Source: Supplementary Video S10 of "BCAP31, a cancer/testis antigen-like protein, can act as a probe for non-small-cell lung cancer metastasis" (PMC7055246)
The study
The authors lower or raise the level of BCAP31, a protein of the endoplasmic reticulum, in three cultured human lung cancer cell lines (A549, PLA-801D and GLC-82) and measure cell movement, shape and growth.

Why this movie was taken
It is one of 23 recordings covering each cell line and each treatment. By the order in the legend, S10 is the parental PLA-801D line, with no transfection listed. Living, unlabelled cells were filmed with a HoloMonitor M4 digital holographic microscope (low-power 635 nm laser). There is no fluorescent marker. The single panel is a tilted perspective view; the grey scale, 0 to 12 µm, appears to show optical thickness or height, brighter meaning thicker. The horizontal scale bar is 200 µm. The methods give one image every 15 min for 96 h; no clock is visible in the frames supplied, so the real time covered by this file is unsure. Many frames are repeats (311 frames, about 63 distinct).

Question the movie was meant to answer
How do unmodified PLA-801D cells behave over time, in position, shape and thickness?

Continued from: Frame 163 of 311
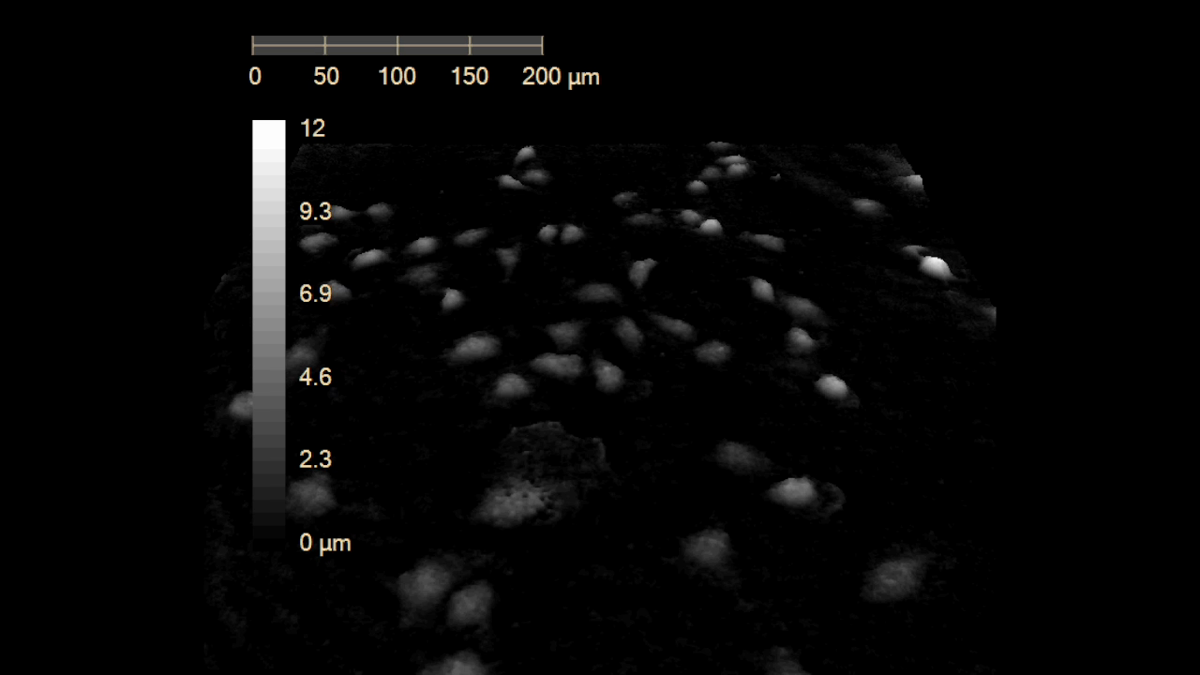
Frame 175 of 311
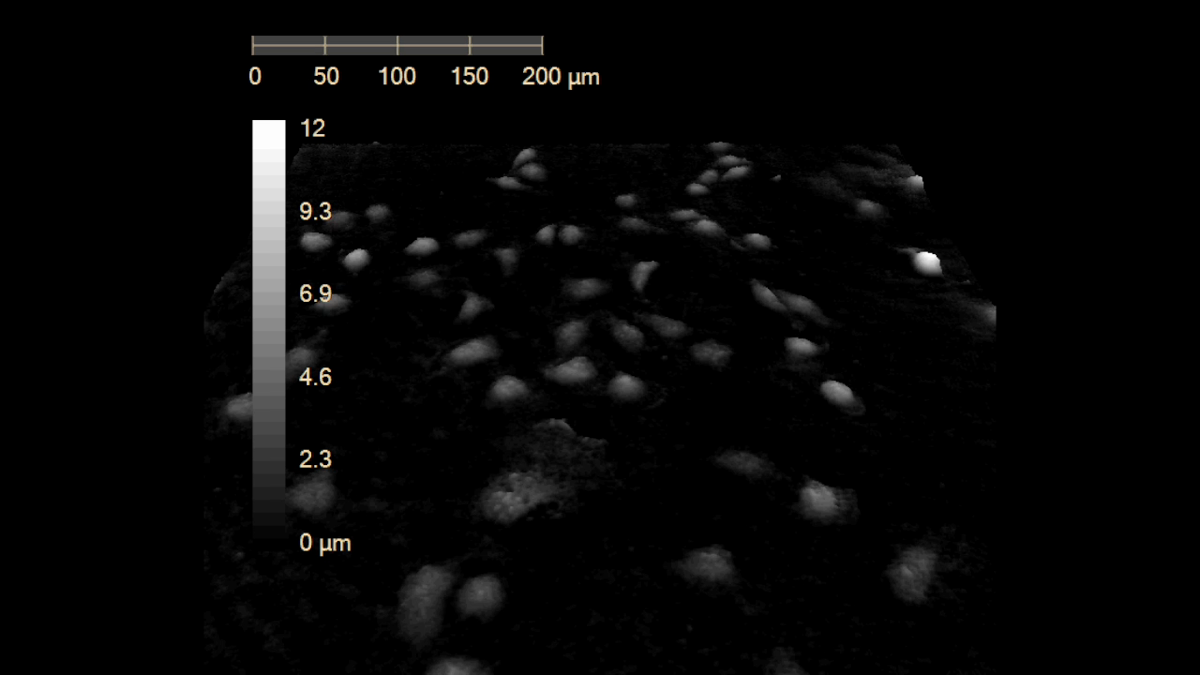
Crawling dominates this interval and no division is visible. The thickened cell beside the giant one completes a clear movement cycle: its lamella extends, its body stretches into the space behind it, then gathers into a compact mass farther forward. This strengthens the lamella-led reading, with actomyosin contraction probably pulling the body up once the front adheres. A smaller cell behind the giant one likewise shifts toward its faint fringe, leaving its neighbour.

Contacts remain temporary. Two slender cells farther back slide into side-by-side alignment; a third briefly meets them through a thin bridge, then shortens away.

The giant cell's sheet loses part of its side margin, while its far rim becomes thicker and folded, fitting a ruffle on a retracting edge; its advance is therefore reversible. Its larger pits do not return.

The very bright far-side cell pulls in most of its curved rim and becomes a dome that reaches the 12 µm top of the height scale, with only a thin strand still reaching outward. A dimmer cell behind the height scale also compacts. Mitosis is possible in both, but neither splits; in the far-side cell the slow thickening over many steps is unlike the one-step rounding of the dividing cells.

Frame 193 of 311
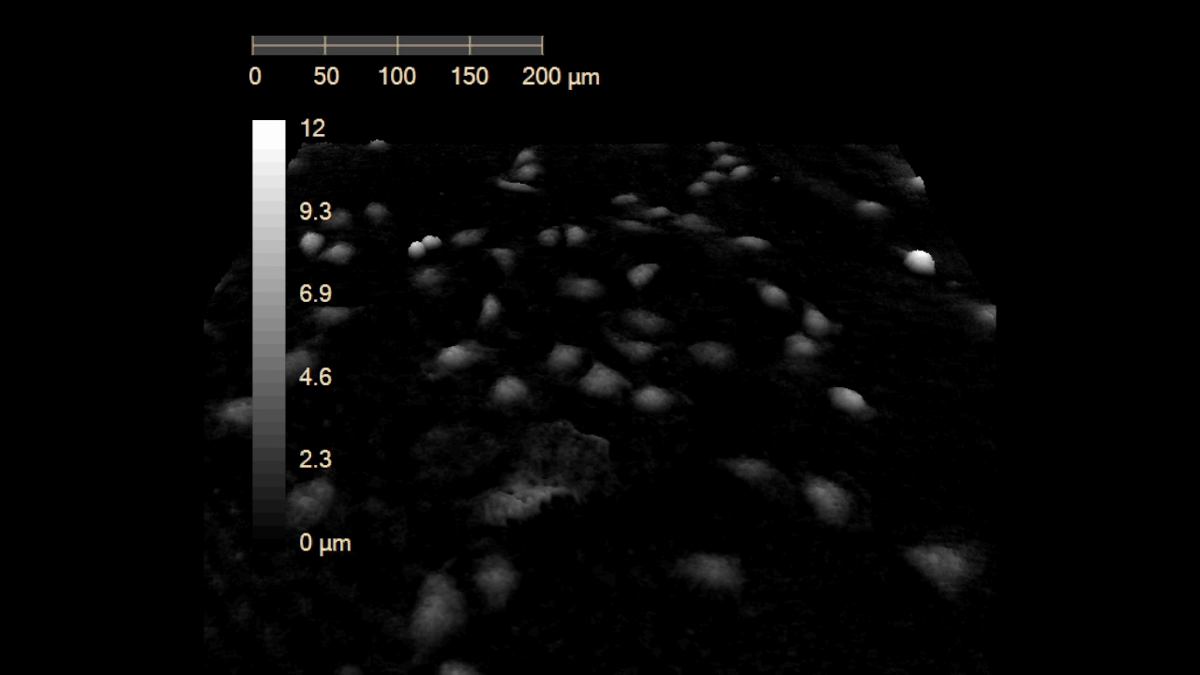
A cell near the height scale divides, following the familiar order: its low body rounds into a very bright dome, then resolves into two compact, touching daughters that have not yet respread. The dim cell behind the scale instead flattens without splitting, so its earlier compaction was probably just a shape change. The very bright far-side cell remains a single dome near the top of the height scale, its last thin strand shrinking. Because it had held out a broad sheet shortly before, it has rounded by giving up adhesion rather than by never attaching; delayed mitosis remains possible.

The giant cell's sheet re-expands behind a smoother, thin rim, reversing its recent retraction, while its thick mass narrows into a ridge with a notched opposite edge. This looks like front protrusion with rear contraction between remaining adhesions, although the cell has not clearly moved as a whole. A faint patch beside it appears only at the end, so I would not yet call it a new lamella.

The aligned slender cells separate and shorten, one meeting another neighbour. The thickened cell's body fills much of its former fringe, continuing its crawling cycle.

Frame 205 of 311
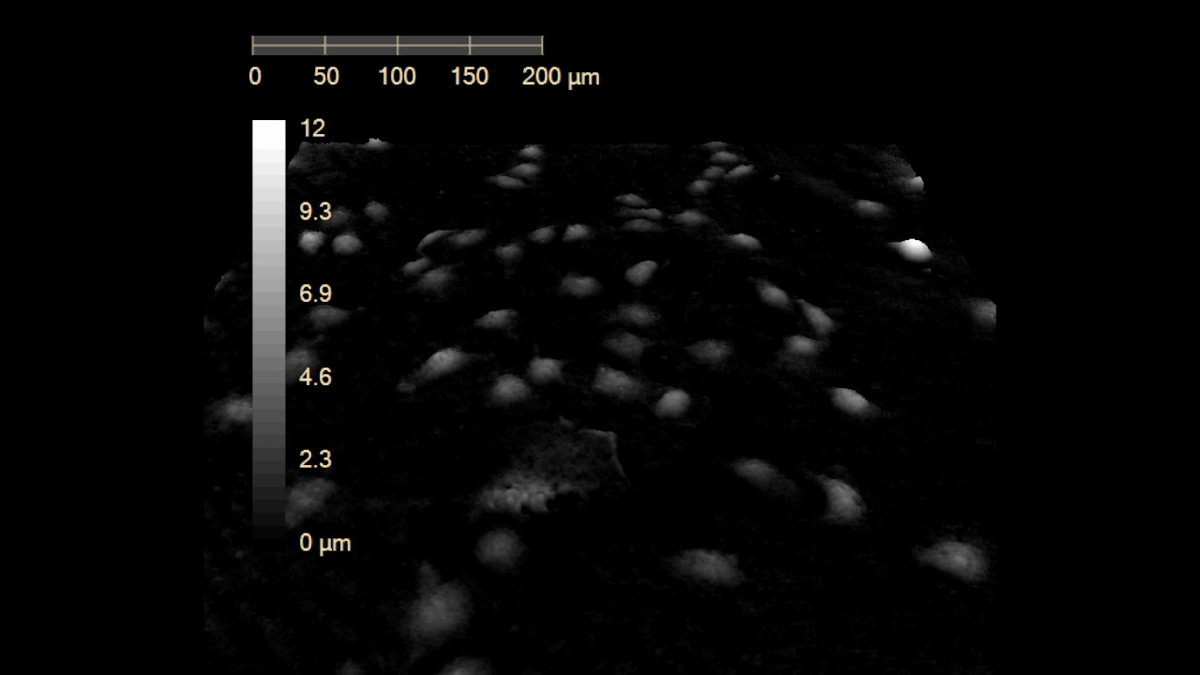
The latest daughters recover from mitosis while their neighbours crawl, and no new division is visible. The bright sisters near the height scale dim in one recorded step, then draw apart; one lengthens into a curve against a neighbour, so adhesion and spreading return quickly.

The giant cell remodels its sheet margin: the side rim first thickens, probably as a ruffle, then becomes a thin, straight edge drawn to a point, suggesting tension between adhesions. Its thick mass becomes more granular and pitted. The faint patch beside it vanishes at the first step, so it was not a lasting lamella.

Behind it, one cell thickens into a crescent with a thin loop at one side, then shifts that way and gathers into a dome, another protrude-and-follow cycle. A neighbour loses its tapered edge and compacts as it moves off, probably releasing its rear.

The very bright far-side cell shifts and regains a small taper without splitting, making ordinary mitosis less likely, although delayed division remains possible.

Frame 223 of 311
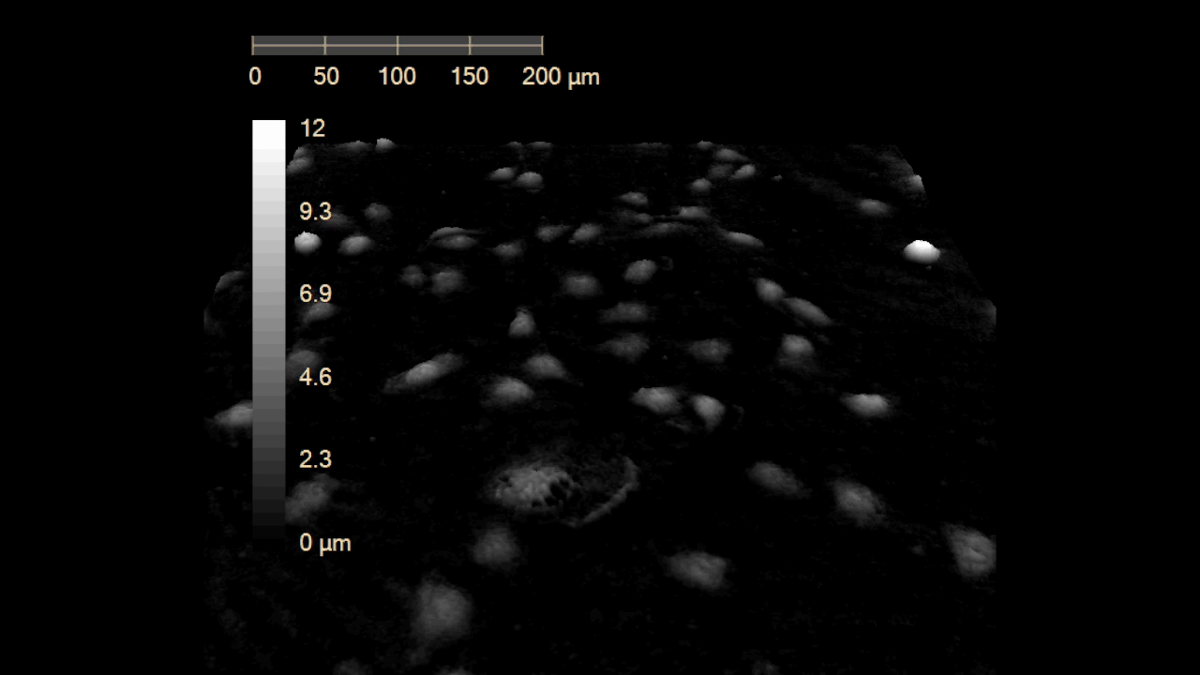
The giant cell redirects its protrusion rather than simply extending it. Its straight, pointed margin bows outward into a curved, thickened rim that slides round the flank facing away from the height scale, as expected if the corner adhesion releases and actin ruffles the new edge, while the sheet's far part withdraws. Its granular mass, probably perinuclear, gathers into a rounder mound. Sharply bounded pits enlarge where mound meets lamella, then cluster against the mound. Vacuoles could do this, but so could thin cytoplasm stretched between the two, so their identity stays open.

Behind it, two neighbours crawl the same way, the leading one following its thin, looped fringe. A third cell shortens, then tapers toward a different side, so its polarity is easily reset. In front, the triangular cell withdraws its point, probably releasing an adhesion.

No division is evident. The very bright far-side cell loses its taper again without splitting. It has now stayed near the 12 µm top of the scale for about nine recorded steps, where dividing cells here stay single for one or two, so rounding through loss of adhesion fits better than normal mitosis; arrest is not excluded. A cell beside the height scale rounds and thickens, possibly entering mitosis.

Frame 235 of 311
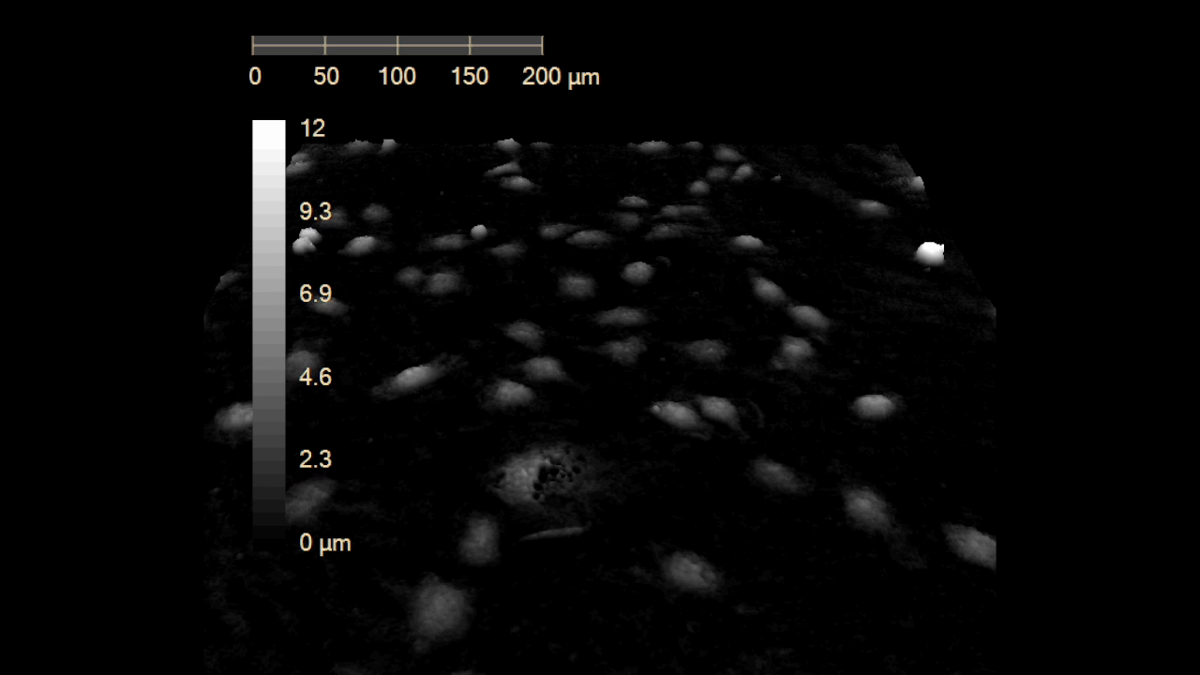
The giant cell carries its protrusion farther round its perimeter, now to the side facing the viewer. The thick ruffle on its flank fades behind as a fainter rim forms ahead of it on the near side, then sharpens into a thin, straight edge beyond a faint sheet. The steps join up, so this looks like a lamellipodium travelling along the edge, with actin assembly starting ahead while old adhesions let go behind; other cells show protrusions that travel along the perimeter (PMC3914813). Pits scatter through the old side of the sheet during this switch, then cluster beside the thick mass, so vacuoles and uneven, thin cytoplasm both remain possible.

Beside the height scale, the bright, round cell splits into two touching daughters in the last recorded step, confirming the mitosis I had called only possible. Farther back, the long profile parts because one sister of an earlier division, which had lain stretched along a neighbour, slips past it and ends compact and bright. This is migration after division, not a new one.

Behind the giant cell, the crawling pair closes up and keeps following the leader's thin fringe. The very bright far-side cell shifts outward, still unsplit, but the field edge now may hide part of it.

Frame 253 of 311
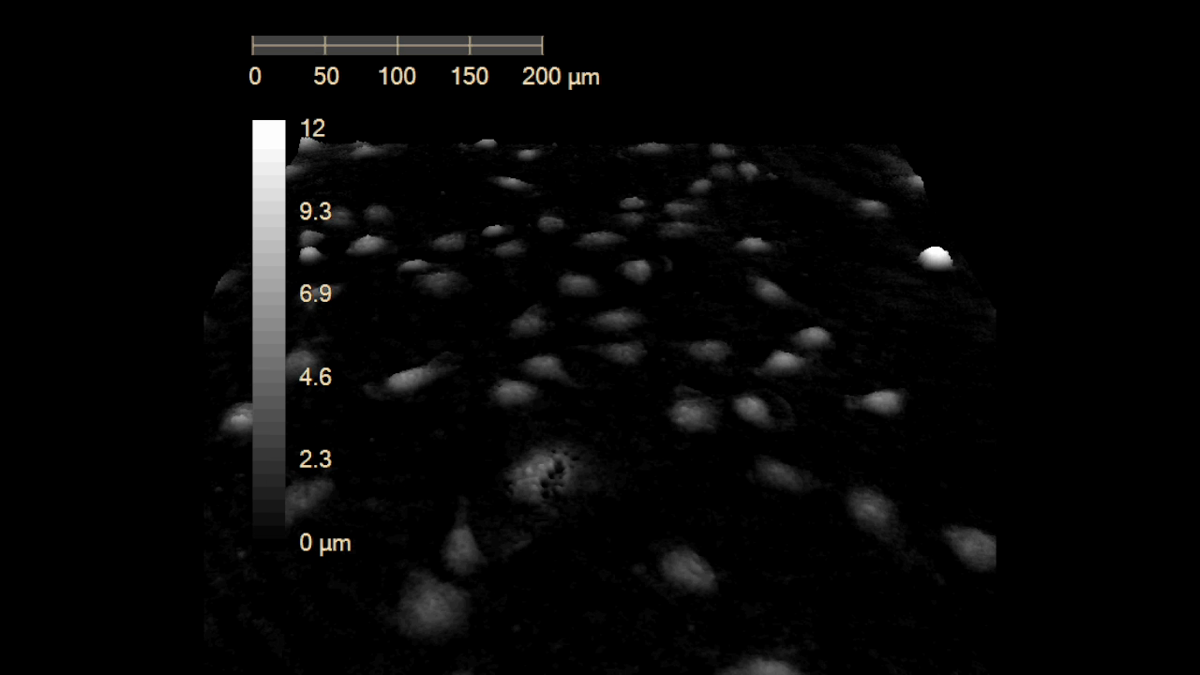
The giant cell does not advance behind its near-side protrusion. The thin edge there lengthens until one end meets the triangular neighbour in front, then shortens to a fragment over a faint sheet lying on that neighbour's side, while the thick mass contracts into a rounder mound and draws back. The leading edge is therefore still shifting round the cell, and its adhesions probably carry too little force to pull the mass. Its pits shrink as the thick mass spreads, then return on the same side. The neighbour in front grows a slender point alongside the sheet, either a new extension or a tail stretched by contact.

Behind it, the crawling pair separates as the leader keeps its looped fringe, so the follower is not firmly coupled. Farther out, a cell extends a thin, curved rim, then gathers its body toward that side. Another rounds and brightens but then grows a process, so it was not dividing.

The newest sisters beside the height scale dim as they begin re-adhering. No new division is evident; the very bright far-side cell, now seen whole, remains a single dome.

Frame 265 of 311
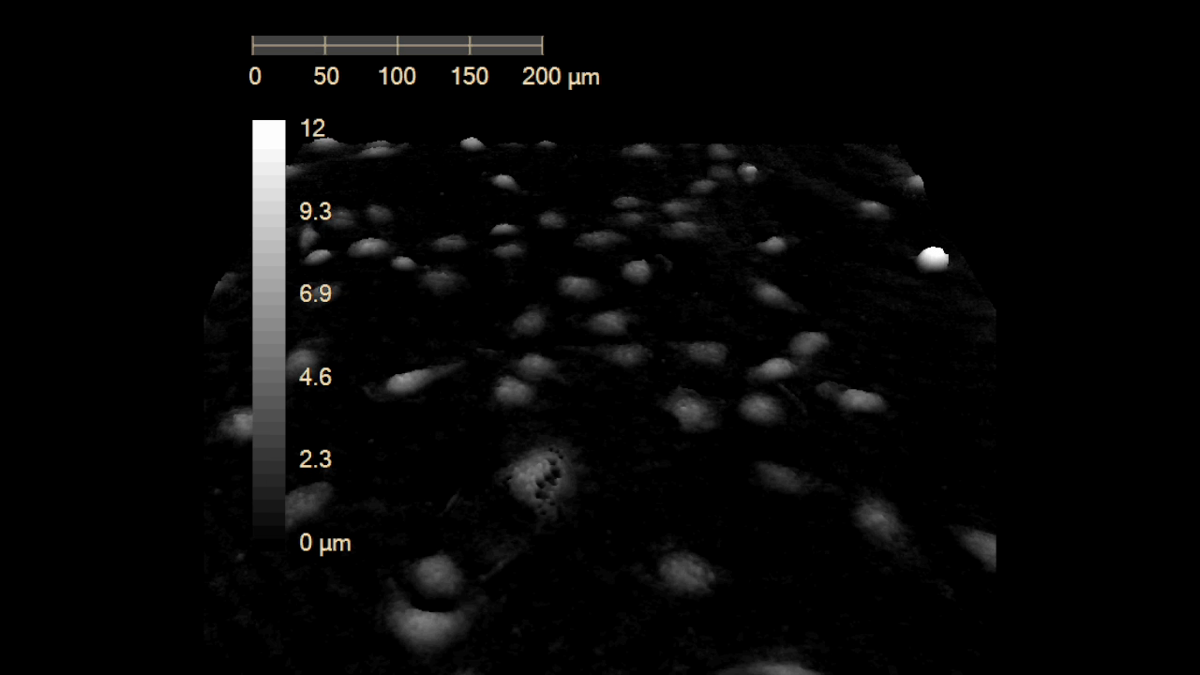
The triangular cell in front of the giant one lets go of its rear. Its slender point stretches and thins while its base broadens, then vanishes abruptly as the body becomes a round dome against the nearest cell, so the point was probably a trailing tail under tension. A faint sliver lies along the former tail's path; it could be a retraction fibre or part of the giant cell's neighbouring thin margin. The nearest cell becomes a crescent around the newcomer, probably indented by contact, though the dark gap may partly reflect failed phase reconstruction.

The giant cell keeps a sharp, straight edge on its near side, beyond a faint sheet. Its pits stay beside the thick mass as a persistent row, leaving vacuoles plausible.

Far back, a cell that has reached toward a small, long-stationary particle makes contact with it; the separate particle disappears and the cell turns compact and brighter. It probably drew the particle onto or into itself, although uptake cannot be told from sticking.

Behind the giant cell, the looped-fringe cell becomes rounder and leaves a thin strand, while another cell advances behind its lamella. The newest sisters separate and dim, completing early respreading. No division is evident; the very bright cell remains unsplit.

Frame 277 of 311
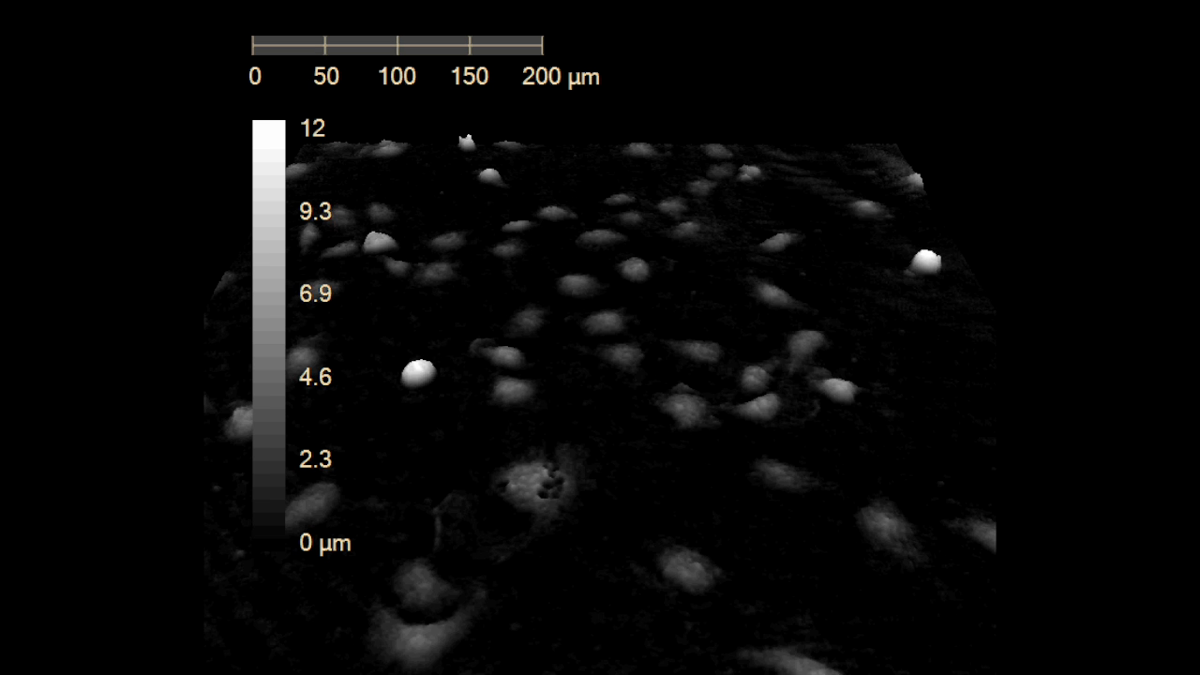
A new mitosis probably begins here, while the giant cell swings its protrusion round to the side facing the height scale. The long, bright cell between the giant cell and the height scale keeps its taper, then becomes a brilliant sphere within the last recorded step, rising from about 6 to nearly 12 µm, as expected when adhesions loosen and cortical tension rises. It has not split. Two cells farther back also compact and brighten, but less convincingly.

The faint sliver in front lengthens into a curved rim, and a faint boundary then links it to the giant cell, while the straight near-side edge fades. The sliver therefore belongs to the ruffled edge of a very thin, wide lamella, which continues the travel of the leading edge round the cell. The pits gather into a tighter cluster on the opposite flank, where the old sheet used to be. They have not followed the sheet, which favours structures anchored near the thick mass, such as vacuoles, over thin spots made by spreading.

Behind the giant cell, a neighbour extends a thin, looped fringe and its body follows, again lamella first. The cell that lost its tail flattens beside the crescent cell, probably re-adhering. The very bright far-side cell remains unsplit.

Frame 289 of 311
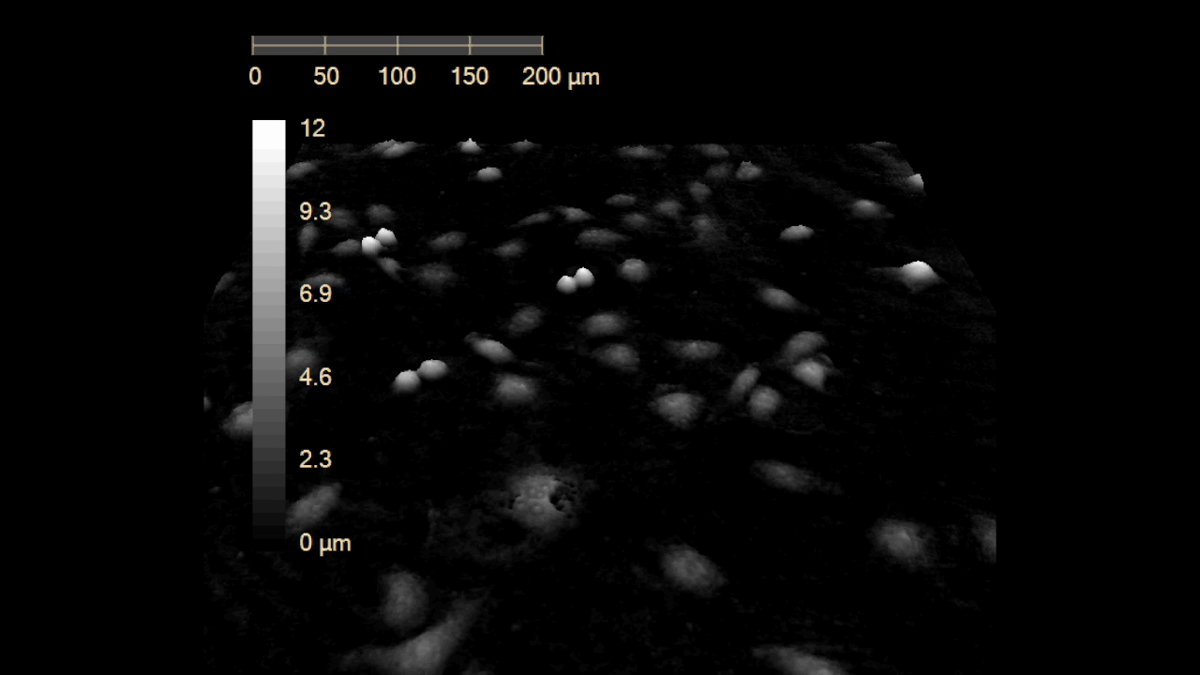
Proliferation peaks here, with three cells dividing, more than in any earlier interval. The sphere between the giant cell and the height scale splits in the first recorded step, confirming its suspected mitosis, and its daughters stay compact. One of the farther-back cells I had doubted brightens into a dome, then splits in the next step. A low, flat cell in mid-field follows the same two-step course, going from about 4 to 11 µm, so rounding is again brief. Another cell toward the far side compacts to only about 7 µm and then flattens without splitting, so thickness helps tell mitotic rounding from ordinary contraction. Nothing here shows that the three divisions share a trigger.

The very bright far-side cell instead puts out a thin process, then broadens at its base into points and loses some thickness. It is regaining its grip after long rounding without dividing, which favours reversible detachment over stalled mitosis.

The giant cell's rim facing the height scale fades, so the lamella has either thinned or withdrawn, while its clustered pits give way to one larger notch, possibly by merging. In front, the two pressed cells part and lengthen. Behind it, the bright crawler moves up against a neighbour, while the cell with the looped fringe rounds up as that fringe grows faint.

